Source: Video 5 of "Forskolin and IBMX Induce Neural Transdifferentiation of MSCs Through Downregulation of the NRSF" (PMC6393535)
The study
The authors culture mesenchymal stem cells (MSCs) from the bone marrow of Sprague-Dawley rats and ask whether NRSF, a transcriptional repressor of neural genes, has a role in the neural-like changes that can be induced in these cells with forskolin and IBMX. They raise or lower NRSF and test gene expression and calcium responses to neurotransmitters.

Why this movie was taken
It belongs to the NRSF silencing experiments, in which cells are transfected with siRNA against NRSF and imaged about 72 h later; here the neurotransmitter is glutamate. Cells are loaded with the calcium dye Fluo-4 and imaged live on a confocal microscope at 37 °C. Colour is a spectral intensity scale: cool colours (blue) are low fluorescence, warmer colours are higher, meaning more cytosolic calcium. Single panel. By the methods, images were taken every 1.137 s and glutamate (final 100 µM) was added after 15–20 images; it is unsure whether this 122-frame file keeps every image or the exact addition frame. No clock or scale bar is visible in the first and last frames.

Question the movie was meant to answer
Does cytosolic calcium change in NRSF-silenced MSCs after glutamate is added, and if so, in which cells and when?

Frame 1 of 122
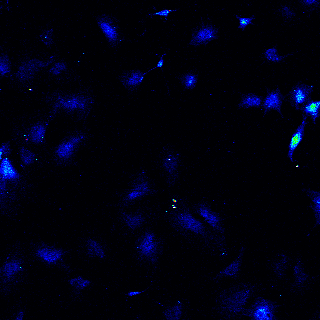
These bone-marrow MSCs, treated with siRNA against NRSF, mostly give a low Fluo-4 signal, as cells near resting calcium would, and by the stated protocol glutamate has probably not been added yet. A resting cell keeps cytosolic calcium near 100 nM by pumping it out across the plasma membrane and into the endoplasmic reticulum, so opening a channel in either membrane can raise it within seconds. Fluo-4 brightens when it binds that calcium, but one frame cannot show whether these cells are at their lowest level or already somewhat raised.

NRSF normally recruits co-repressors to neural genes, and in other cells its targets include some glutamate receptor subunits. The experiment therefore asks whether cells with less NRSF respond to glutamate, either by calcium entry linked to ionotropic receptors or by IP3-driven store release downstream of Gq-coupled metabotropic receptors.

The cells are sparse and varied: many are broad, flat and dim, while others are compact or spindle-shaped, some with thin processes. A spindle cell and its neighbour near one edge of the field are clearly brighter. They may hold higher calcium or be spontaneously active, as MSCs can be, but Fluo-4 is not ratiometric, so a thicker cell body or heavier dye loading could look the same. Only each cell's change from its own baseline can reveal a response.

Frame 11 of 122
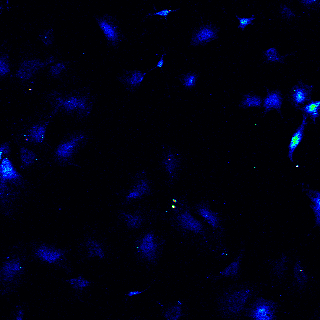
Most of these cells hold calcium steady for the first nine images, with leak and pumping in balance, but one cell cut off by the edge of the field, below the bright spindle cell, goes through a real calcium rise. From about the fifth image its Fluo-4 signal climbs by more than half over some six images. A focus shift is unlikely because no other cell follows it.

In the last two images calcium may be starting to fall elsewhere. The compact cell two places from the spindle cell's upper neighbour, the compact upper-middle cell, one cell of the central pair and the cell left of that pair each dim by about a tenth or more. Nine flat images before this make gradual bleaching a poor explanation.

If every image was kept, this is about 11 s into the recording, before the stated glutamate addition, so the edge cell's rise is probably spontaneous. In other MSC preparations such activity involves IP3-receptor store release (PMC4999807). An early addition cannot be excluded, as the addition frame is uncertain.

The bright spindle cell slips only slightly and its neighbour is steady, which weakens the idea that they are oscillating quickly.

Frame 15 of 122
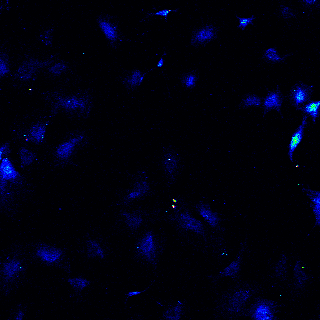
Calcium is now falling in many of these NRSF-silenced cells at once, so leak and pumping are no longer in balance. By the end of the interval about 21 of 38 measured cells have lost more than a tenth of their starting Fluo-4 signal. The compact cell two places from the spindle cell's upper neighbour has dropped most, by roughly two fifths, while several broad cells have barely begun. The order does not sweep across the field, so it does not look like a wave passed between cells.

The fall is probably a real drop in calcium as pumps outrun leak. Bleaching should have begun with the first image, and a focus change should have altered outlines and debris, which stay the same. Something in the bath, such as added fluid or a temperature change, could lower calcium in many cells together, but the movie does not show what changed.

The edge cell behaves differently: it stays at its raised level instead of falling. Its rise was therefore genuine.

If every image was kept, this is about 16 s in, at the earliest stated addition point. Much of the fall precedes that point, so glutamate is not its obvious cause unless it was added earlier than stated. No cell newly rises.

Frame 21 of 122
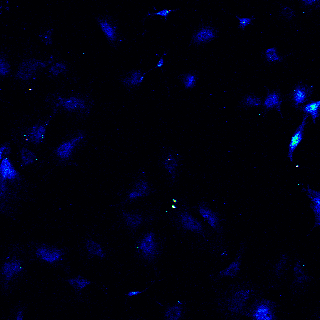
Calcium keeps falling across most of these NRSF-silenced cells, so pumping still exceeds leak and release. About 30 of 38 measured cells are now more than a tenth below their starting Fluo-4 signal, with a typical loss near a fifth. The earliest to fall, including the compact upper-middle cell, the slender cell linked to it and the compact cell near the spindle cell, are levelling off, while later ones such as that compact cell's adjacent neighbour are still dropping. The edge cell now eases down slowly from its raised level, as its own transient begins to clear.

If every image was kept, this is about 23 s in, and the stated window for adding glutamate has just closed. Calcium-permeable ionotropic receptors would probably raise calcium within about a second of glutamate reaching a cell, while Gq-coupled receptors usually need several seconds to make IP3 and open the stores. No cell newly rises, so there is no sign of a fast response so far. It cannot be ruled out, because glutamate may have been added only an image or two ago. The falling baseline also matters: a later rise could be a response, or a partial return to the level these cells held at the start.

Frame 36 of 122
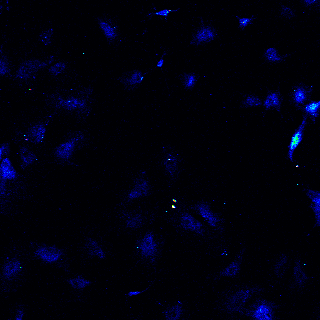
Calcium in most of these NRSF-silenced cells finishes falling early in this interval and settles at a new, lower level, where leak and pumping balance again. Typical cells end about a quarter below their starting Fluo-4 signal. The compact cell near the spindle cell has lost more than half, while a few have lost under a tenth. A plateau after the fall argues against bleaching as its main cause, and such unequal losses fit cells that began with different amounts of raised calcium. The spindle cell's bright neighbour is an exception and keeps drifting down.

If every image was kept, the recording is about 40 s in, some 17 to 23 s after the stated glutamate addition. That should be ample for ionotropic entry and usually enough for IP3-driven store release, yet no cell has clearly risen. Most cells therefore probably lack an effective, promptly acting route from glutamate to cytosolic calcium, but this does not show that receptors are absent. In other cells, AMPA receptors containing edited GluA2 pass little calcium and desensitise within milliseconds, while NMDA receptors need a co-agonist and relief of magnesium block. A slower Gq-coupled response, late addition or slow mixing remains possible.

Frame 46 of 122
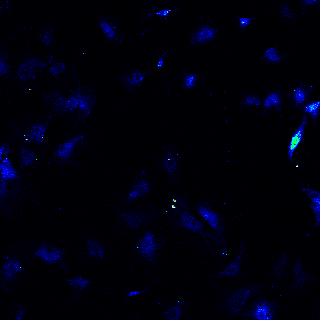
Calcium is now rising in at least four of these NRSF-silenced cells, and a slow rise in the bright spindle cell is among the clearest. Its Fluo-4 signal climbs steadily by about a quarter, well beyond its image-to-image noise. In the closely apposed pair near the centre, one cell rises by about a third and peaks near the end, while its partner barely changes. The broad, dim cell in the upper left brightens over the last few images, mostly on the side nearer the field's centre. A small round cell beyond the slender cell also climbs gradually. Most cells stay at their new low level.

If every image was kept, this is about 51 s in, roughly 28 to 35 s after the stated glutamate addition. Slow, staggered onsets would fit IP3-driven store release better than prompt ionotropic entry, with cells differing in receptor number or store content. The near coincidence of several onsets after a quiet spell could reflect a shared trigger such as glutamate, but uneven arrival, recovery from the earlier fall and spontaneous activity remain possible. A general focus shift would not single out one cell of a pair.

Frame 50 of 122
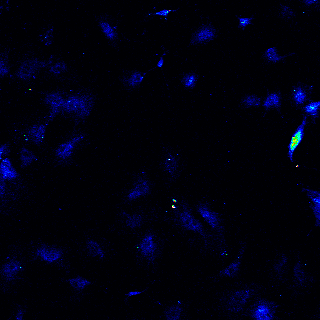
The broad, dim cell in the upper left carries a calcium wave across its body. The side nearer the field's centre is brighter at first; the opposite side, with a thin extension below it, brightens over the last two or three images while the first side dims slightly. This order would fit IP3 receptors releasing stored calcium that triggers neighbouring receptors as pumps clear the region behind. The two sides could instead be touching cells, with the signal passing through gap junctions or secreted ATP, or responding one after the other.

The spindle cell keeps rising by about another quarter, so its change is no longer flicker. Its free end and middle are ahead of the end that points to its neighbour, which suggests a slow spread along the cell rather than a signal arriving from that neighbour.

In the central pair, the cell that rose earlier dims as its transient is cleared, while its partner and the cell left of the pair begin to edge upward. Most other cells stay low. If every image was kept, this is about 56 s in, so a delayed glutamate response or spontaneous activity both remain possible.

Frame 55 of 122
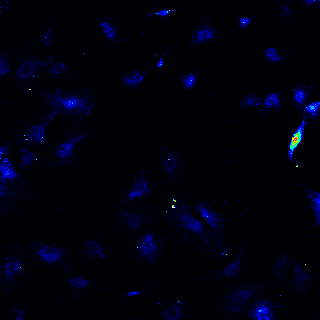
The bright spindle cell reaches the peak of a large calcium rise, with Fluo-4 nearly double its level before the rise began. The climb took about 15 s and then flattens over the last two or three images, so release or entry is now about matched by pumping. This slow shape differs from a wave that crosses a cell in a few seconds and suggests a sustained IP3 supply or calcium entry.

The broad cell in the upper left is clearing calcium from its outer cytoplasm while a compact central region brightens. The side that lit up last fades over two or three images, so the signal there was a transient, consistent with store release followed by SERCA and plasma-membrane pumping. The remaining central signal is probably the nucleus and its surroundings: in other cells calcium enters the nucleus through its pores and leaves more slowly than from the pumped cytoplasm. Continued perinuclear release, or simply a thicker cell centre, could look similar. A single bright centre modestly favours one cell over two touching cells.

Both the partner cell of the central pair and the cell left of the pair also climb. If every image was kept, this is about 61 s in; the activity is delayed and still limited to a minority of cells.

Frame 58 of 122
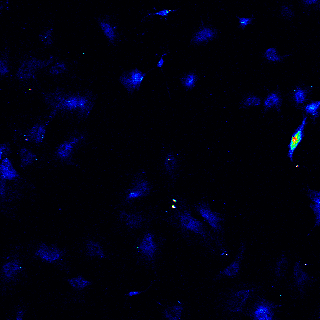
The compact cell in the upper middle fires a calcium wave, and the wave travels toward the slender cell it is linked to. Fluo-4 first rises on the side away from the slender cell, then through the centre, and reaches the facing side one or two images later, with the cell more than doubling its signal. This fits IP3 receptors opening at one site and recruiting their neighbours through released calcium. The slender cell has not clearly brightened before or during the wave, so the signal does not appear to have come from it.

In the cell left of the central pair, the whole body is moderately raised and a patch at one edge brightens sharply over the last images, probably a local release on top of a broader rise.

The broad upper-left cell's central signal persists, then extends toward the field's centre in the last image or two, which fits renewed release beside a still-bright nucleus. The spindle cell has passed its peak and begins to fall, so pumping now exceeds supply. If every image was kept, this is about 65 s in; such staggered onsets fit delayed glutamate signalling or spontaneous activity.

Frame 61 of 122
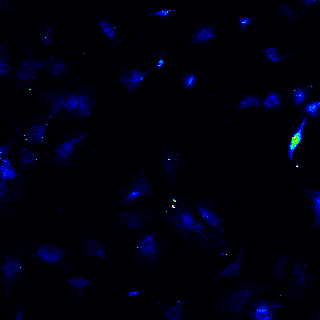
The compact upper-middle cell is clearing calcium from its wave, while the slender cell linked to it begins to rise. The compact cell dims over about three seconds, and the signal lasts longest near the side facing the slender cell, where the wave arrived last; a small fixed bright spot at that edge adds to it. The slender cell climbs in each image, starting within an image or two of the wave reaching that side. A fine process joins the two, so transfer through gap junctions or secreted ATP is plausible, but one such sequence cannot exclude independent firing.

In the broad upper-left cell the compact centre fades, leaving a weak, diffuse signal mostly on the side nearer the field's centre. The spindle cell keeps falling from its peak. The cell left of the central pair keeps its edge patch bright without the signal crossing the body, so local calcium release there is sustained for several seconds.

In the last image the compact cell near the spindle cell starts to brighten. If every image was kept, this is about 68 s in. Activity now involves several cells but stays unsynchronised, which does not separate delayed glutamate signalling from spontaneous release.

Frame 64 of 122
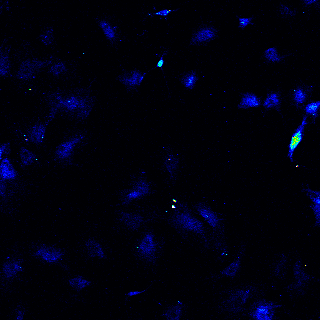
The compact cell two places from the bright spindle cell's upper neighbour fires a calcium wave and nearly triples its Fluo-4 signal. It brightens first on the side away from the adjacent compact cell, then across most of the body within about three images. This fits a calcium wave in which released calcium opens further IP3 receptors. The adjacent cell does not change, so the signal has not visibly crossed to it.

The slender upper-middle cell continues its rise to about twice its earlier level, while its compact neighbour falls back. Its climb has lasted several seconds longer than the neighbour's whole wave, so it needs its own release or entry even if it was triggered from outside.

In the cell left of the central pair, the edge patch dims somewhat while the rest stays raised, which fits a local calcium signal being cleared better than a dye-rich compartment. The spindle and broad upper-left cells keep recovering. At about 72 s, if every image was kept, activity reaches more cells but stays staggered, so glutamate is still unproven as the cause.

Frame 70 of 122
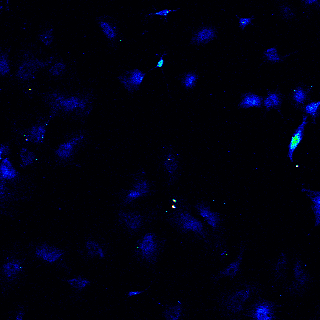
The compact upper-middle cell fires a second calcium wave, again starting on the side away from the slender cell and reaching the facing side about three seconds later. This comes about 12 s after its first peak if every image was kept. The same starting side and direction favour a preferred release site there. Repeated pulses would fit IP3 receptors that open, inactivate and recover as SERCA refills the store, although two pulses do not establish a regular oscillation. The slender cell was already at its raised plateau and gains nothing clear from this second wave, which weakens simple transmission from its neighbour.

The compact cell near the spindle cell also pulses a second time: its wave fills the side near its adjacent neighbour, the cell dims briefly, then the whole body brightens again in the last two images. The neighbour still does not follow.

The spindle cell goes on recovering. The dim cell below the one left of the central pair, and a cell cut off by the field's far edge near the broad upper-left cell, begin slow rises. At about 78 s, repeated firing in a few cells could reflect ongoing glutamate stimulation or spontaneous activity.

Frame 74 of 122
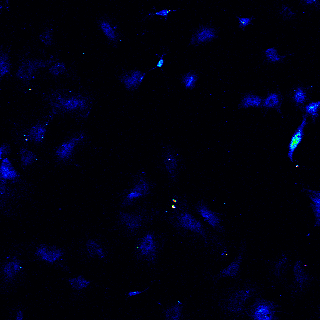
Both pulsing cells are clearing calcium together. The compact upper-middle cell falls over three images, from the far side first and last on the side facing the slender cell, the order in which its wave passed. Release has probably stopped there while SERCA and plasma-membrane pumps remove what was freed. A small spot at the facing edge stays bright as it has throughout, so it is better read as a dye-rich structure or the base of the linking process than as a release site. The cell already edges up slightly in the last image.

The compact cell near the spindle cell declines by about a third from its second peak but remains about twice its level before the pulses. Its adjacent neighbour shows no rise. The slender cell remains raised but slightly dimmer, so its clearance may be starting.

The cell left of the central pair and the cell below it stay raised, and the spindle cell continues to fall. No new cell clearly joins in. At about 83 s, if every image was kept, the cells are between pulses, which does not separate a delayed glutamate response from spontaneous release.

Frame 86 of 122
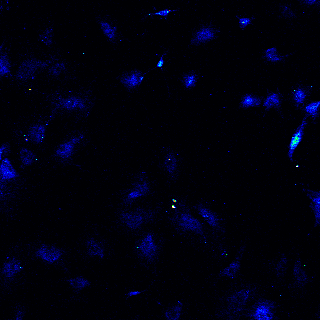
The compact cell near the spindle cell is releasing calcium in repeated pulses. Its Fluo-4 signal rises again early in the interval, first on the side away from its adjacent neighbour. The brighter region then shifts toward that neighbour, and the cell falls to about half its peak before brightening again in the last image. The repeated starting side suggests a preferred site where IP3 receptors open first, with pumping and receptor recovery separating the pulses. The neighbour still does not follow, so any coupling between them appears weak.

The compact upper-middle cell fires a third, smaller wave early in the interval, again travelling toward the slender cell, clears, and starts a fourth at the end. Its last pulses nearly coincide with the other cell's, but two distant cells could overlap by chance.

Other cells change more slowly. The dim cell below the one left of the central pair and the cell cut off by the far edge each rise by about a quarter to a third, one cell of the pair and the cell left of it brighten briefly again, and the spindle cell returns to its level before its rise. The slender cell stays raised. At about 97 s, this recurrence fits glutamate-driven IP3 signalling, but spontaneous MSC oscillations would look the same without an untreated comparison.

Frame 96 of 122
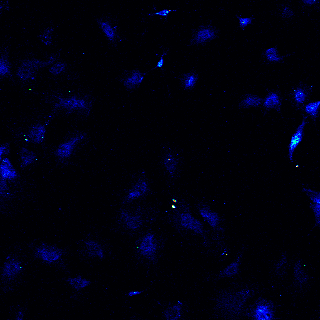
The compact cell near the spindle cell completes its fourth calcium pulse and then clears it. Fluo-4 is brightest at first in the centre and the side away from its adjacent neighbour. Over two to three seconds the peak moves to the neighbour's side, then the whole cell fades over several more seconds to a low, even level, though still slightly above where it stood before it began to pulse. The fast spread and slower decline fit a regenerative IP3-receptor wave followed by SERCA and plasma-membrane pumping, and the repeated direction strengthens the case for a preferred initiation site. The adjacent neighbour stays within its flicker, so the wave again does not cross.

The compact upper-middle cell finishes a fourth wave of its own, which fades last on the side facing the slender cell. The slender cell stays raised. The dim cell below the one left of the central pair reaches a slow peak and starts to decline, and so does the cell cut off by the far edge, so their rises last tens of seconds rather than a few. Most other cells remain low. At about 108 s, if every image was kept, glutamate dependence is still unproven.

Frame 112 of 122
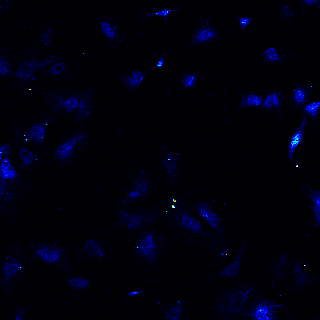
The compact cell near the spindle cell releases calcium again, its fifth pulse, after staying low for about ten seconds. Fluo-4 brightens in the side away from its adjacent neighbour first, and the peak then takes some six to eight seconds to reach the side near that neighbour, where the signal is still high at the end. This wave is weaker and slower than the earlier ones, which crossed in a few seconds or less. It keeps the same direction, so the preferred starting site persists, but the store may be less full or the IP3 receptors less excitable. Uneven spacing also suggests irregular firing rather than a strict oscillator.

The neighbour stays within its flicker, so coupling looks weak. The compact upper-middle cell shows only a small, brief rise early on. In the central pair, one cell brightens modestly and stays raised while its partner barely changes, suggesting a separate small release. The slender cell dims late, so pumping may now be outpacing calcium supply, and the slow risers near the field's far edge and left of the pair keep declining.

Most cells stay low. At about 126 s, if every image was kept, this sparse activity still does not separate glutamate signalling from spontaneous firing.

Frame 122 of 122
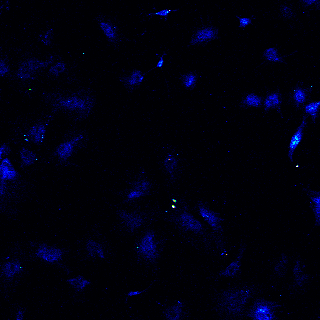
The compact cell near the spindle cell fires a sixth calcium pulse soon after the slow wave and has begun to rise once more when the movie ends. Fluo-4 brightens on the side away from its adjacent neighbour within the first few images, shifts toward that neighbour, and falls by about a third over several seconds as SERCA and plasma-membrane pumps catch up, before climbing in the last two images. The neighbour again does not follow, so coupling still looks weak. The slender cell remains raised with fluctuation, so its late dimming was probably not the start of full clearance. The compact upper-middle cell shows one more small pulse, and in the cell left of the central pair the signal edges up at the end, most in its edge patch. The spindle cell drifts slightly lower and ends about a quarter below its level before its large rise.

At about 138 s, if every image was kept, roughly eleven of 38 measured cells have shown clear calcium rises, beginning from about 20 to 50 s after the stated addition, with no prompt shared rise. That clustering favours delayed glutamate-linked IP3 signalling modestly, but calcium was already falling before the stated addition, so there was no settled baseline to compare with. Without vehicle and control-siRNA recordings, neither glutamate nor NRSF loss can be assigned as the cause.

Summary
Resting MSCs keep cytosolic calcium low by pumping it out of the cell and into the endoplasmic reticulum. Opening plasma-membrane or store channels raises it, and Fluo-4 brightens. Times assume every image was kept.

The first change was a shared fall. After nine steady images, about 33 of 38 measured NRSF-silenced cells dimmed between roughly 10 and 30 s, typically by a quarter and in one cell by more than half, then levelled off. One cell at the field's edge instead rose by more than half from about 5 s.

From about 40 s, rises followed in a minority. One cell of the central pair peaked near 50 s. The spindle cell climbed slowly to nearly double its level at about 60 s, then declined to the end. Calcium crossed the broad upper-left cell at 49–58 s. The compact upper-middle cell fired waves near 65, 77, 86 and 98 s, all travelling toward the slender cell, with smaller rises later. The slender cell rose from about 66 s and stayed raised. The compact cell near the spindle cell pulsed at least six times between about 70 and 132 s. A few cells rose slowly, peaking near 80–100 s.

Staggered, travelling, recurrent rises fit IP3-driven store release followed by pumping, but the movie does not identify the channels.

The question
Partly. Calcium changed in most cells, but the shared change was a fall. About eleven of 38 cells later rose clearly, with two or three weaker ones; several others stayed at the low level. There was no prompt shared rise by frame 36, about 17–23 s after the stated addition. The clearest rises were in the pair cell (frames 37–50), the spindle cell (38–85), the broad upper-left cell (43–64), the compact upper-middle cell (55–92), the slender cell (59 onward) and the pulsing compact cell (61–122).

The movie does not show that glutamate caused them. The fall began near frame 10, before the stated addition, and the addition frame is unmarked. Some rises only regained the starting level, although the spindle, slender, upper-left and two pulsing cells clearly exceeded it. Spontaneous oscillation is common: about 81% of human MSCs on glass showed it in one study (PMC4203723). Without vehicle and control-siRNA recordings, NRSF's role stays open.

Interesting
1. The two pulsing cells repeatedly started their waves on one side, the compact cell near the spindle cell away from its neighbour and the upper-middle cell away from the slender cell. This could mark preferred release sites, perhaps rich in IP3 receptors. Their closely spaced pulses, about 6 to 13 s apart, are faster than the spontaneous intervals of 26 s or more reported in human adipose MSCs, though those were imaged only every 10 s (PMC4999807). I am fairly confident of the direction and less so of the mechanism. Faster imaging with an ER marker, local IP3 uncaging and calcium-free medium would test it.

2. The slender cell began to rise within an image or two of the first wave reaching the side of the compact cell that faces it, along a fine linking process. Gap junctions or secreted ATP could carry a signal, but later waves added nothing clear, so my confidence is low. Stimulating one cell, with carbenoxolone or apyrase as blockers, would test it.

3. The shared fall is clear, its cause is not. A flat start and a later plateau argue against bleaching, and steady debris and outlines argue against a focus change. A bath change, possibly an addition earlier than stated, or the end of a raised calcium state could explain it. Vehicle addition, a marked addition frame and a ratiometric dye would separate these.

